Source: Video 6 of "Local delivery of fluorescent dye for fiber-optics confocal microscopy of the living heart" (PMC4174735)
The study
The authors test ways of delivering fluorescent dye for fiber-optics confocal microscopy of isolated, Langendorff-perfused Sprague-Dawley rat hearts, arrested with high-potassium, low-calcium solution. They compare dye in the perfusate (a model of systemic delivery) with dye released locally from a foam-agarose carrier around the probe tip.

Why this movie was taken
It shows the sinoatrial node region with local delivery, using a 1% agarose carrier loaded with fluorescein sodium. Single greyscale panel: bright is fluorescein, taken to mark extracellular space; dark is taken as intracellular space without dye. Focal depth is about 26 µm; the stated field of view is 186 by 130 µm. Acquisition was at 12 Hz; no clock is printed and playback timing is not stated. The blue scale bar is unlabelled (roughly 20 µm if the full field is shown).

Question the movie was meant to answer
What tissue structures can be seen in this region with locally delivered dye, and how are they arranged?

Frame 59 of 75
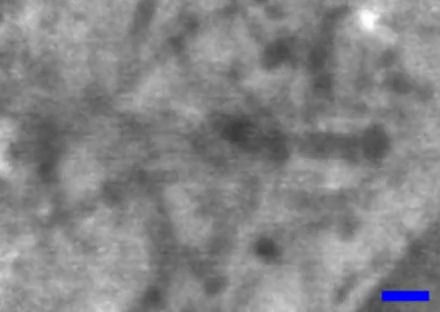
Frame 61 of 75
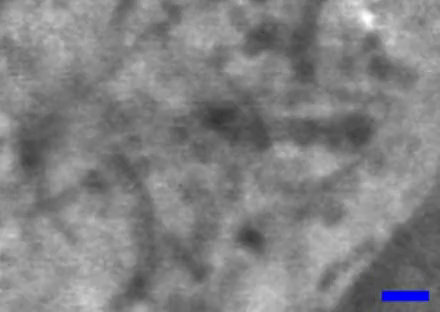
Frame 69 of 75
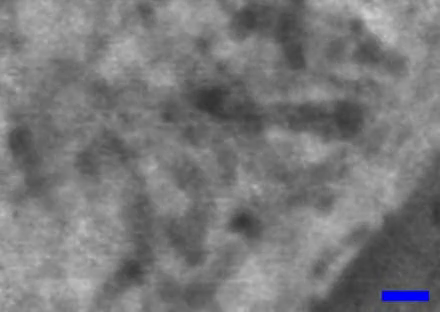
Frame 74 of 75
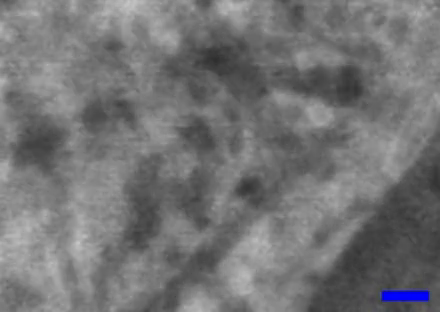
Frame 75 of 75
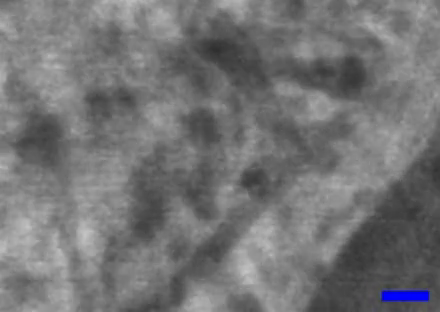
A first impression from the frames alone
Layered, border-parallel organisation beside a dye-excluding region. Seen: several elements run nearly parallel to the sharp border. In order they are a narrow dye-filled line, a thin dark strand, a dye-rich and cell-poor strip, and (frames 74-75) a dark band about 9 µm wide. The horizontal band and rest of the network do not share this axis. The region's interior is wide and shows almost no dye-filled clefts, unlike all the other dark tissue in the movie. Inference: this resembles a vessel with a coaxial adventitia, or a muscle fascicle with a connective-tissue sheath, more than a random meeting of bands. Known: fluorescein is small and crosses leaky barriers readily. A sharp step would therefore need a barrier, low dye access or washout by flowing dye-free perfusate. A darker patch inside the region and the unknown depth keep the lumen reading uncertain.

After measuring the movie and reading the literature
Sharp-edged dark structure beside pacemaker-region tissue, identity unknown
At the end of one recording from the pacemaker region of a rat heart, the irregular cell network gives way to a dye-rich strip about 20 micrometres wide and then a large, straight-edged dark body, which could be a vessel, a nerve, muscle or something else that one optical slice cannot identify.

Near the end of this sinoatrial-node movie the probe drifts from an irregular cell network onto a large dark body with a straight edge. The first reader saw layers running along that edge and suggested a vessel with an adventitia, or a sheathed muscle bundle. Naming the body needs depth, its far wall and second labels. None exists here, so the cause is untested.

The edge is real. In two of two intervals it moves with the neighbouring tissue, within about 6 pixels. It is straight to about 1 um over up to 86 um, and its grey level falls across 4-5 um in 12 of 12 frames, ordinary sharpness for these movies.

The layering is partly right. Texture 8-20 um from the border follows it in five of six frames, then mostly loses alignment, with a weaker rise at 30-40 um. The thin dark strand is visible along only part of the border. The outer dark band, which completed the coaxial picture, ran 10-22 degrees off the border in four of five frames, by a noisy measure. A control box at the strip's outer limit also missed the border direction. So one dye-rich strip is supported; a full set of coaxial layers is not.

Inside, I saw no clefts by eye, but the measured cleft-free size depends strongly on threshold. Texture is less aligned than three-quarters of working-myocardium samples in six of six frames, yet lies within Video 4's lower tail in three, and matches this movie's disordered nodal tissue. The interior is brighter than the darkest cells and holds a darker patch that moves up with the tissue. A fixed object is awkward for a flowing lumen, unless it is attached or part of the wall.

What is the body? A lumen cleared by dye-free perfusate fits the experiment, and the authors make the washout argument themselves. A nerve sealed by perineurium fits, as does dense nodal or muscle tissue. Fat is common over the sheep node, though this edge is too straight for one free adipocyte. I put vessel at 30%, muscle or nodal tissue 25%, nerve 20%, fat and fold 10% each.

The structure appears in one of six movies opened, and not in the only other nodal one. The paper does not describe it: its legend mentions only reticular structures, Figure 5F shows none of it, and the text reports no microvascular features in the node. The group's original node paper could not be opened.

This is probably ordinary anatomy seen once. A z-stack with a perfused vascular label and nerve and muscle markers would settle it.

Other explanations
(a) Muscle bundle or dense nodal tissue with a sheath, about 25%. For: interior grey level and contrast resemble cells; a tissue-fixed internal patch fits; interior coherence overlaps this movie's nodal tissue, and in 3 of 6 frames lies above Video 4's 5th percentile. Against: coherence below the 25th percentile of working myocardium in 6 of 6 frames, and no cleft seen by eye.
(b) Nerve trunk or ganglion with a perineurial barrier, about 20%. For: perineurial tight junctions restrict tracers, and intrinsic cardiac neurons lie on the superior and posterior atrial surfaces in rat; fixed internal bodies are expected. Against: no nerve label and no axon-parallel texture.
(c) Fat cell or lobule, about 10%. For: fat excludes dye, and adipose cover of the node is common and variable in sheep. Against: no consistent curvature, apparent radii about 280 um or more.
(d) Tissue edge, fold or off-tissue view, about 10%. Against: border and internal patch move with the tissue, and off-tissue-like views in the carrier movies are bright (Video 5 frame 75, Video 4 frame 36). A fold is not excluded.
(e) Lymphatic or other, about 5%. A fixed optical mask is excluded by co-motion.

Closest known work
Nearest: PMC4174735 (opened in full, source): same movie and the same washout mechanism; does not mention a large bordered body. What is left as new is only the description of this one border and strip, not a named structure or mechanism. PMC4725960 (passages searched): same group and method; my keyword search returned no passage describing vessels, nerves, fat or sheaths, but I did not read it whole or see its figures. PMC7205220 (passages): sheep histology, minimum node depth 20-82 um from the epicardium by their discussion, often under fat; different species and method. PMC6119778 (passages): review of the perineurial barrier, not in heart. PMC7712215 (passages): cardiac nerves and node. PMC3928358 (Huang 2013, the group's original node study) was not in the open collection, so it is untested and could show the same thing. Other search hits were seen as titles and openings only.

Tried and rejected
Fixed mask or artefact: rejected by co-motion. Cleft-free circle: threshold-dependent within this movie and not discriminating between movies. Relative ridge strength: interior 0.019-0.024, dark tissue of Videos 4-5 0.007-0.042, not discriminating. Interior texture correlation at tissue shift versus zero shift: tissue shift beat zero in only 1 of 8 pairs after fixed-pattern removal (0.38 against 0.37), and wrong-shift controls were sometimes higher, so uninformative. Box control near the strip: came out about 35 deg off the border. Rise of grey level about 18 um inside the border: near the scale bar and on the brighter side of the field, not interpreted. Short-window border widths near 11 um (3 of 5 frames): upper level taken from the brighter far strip, rejected. Edge curvature: unstable in sign.

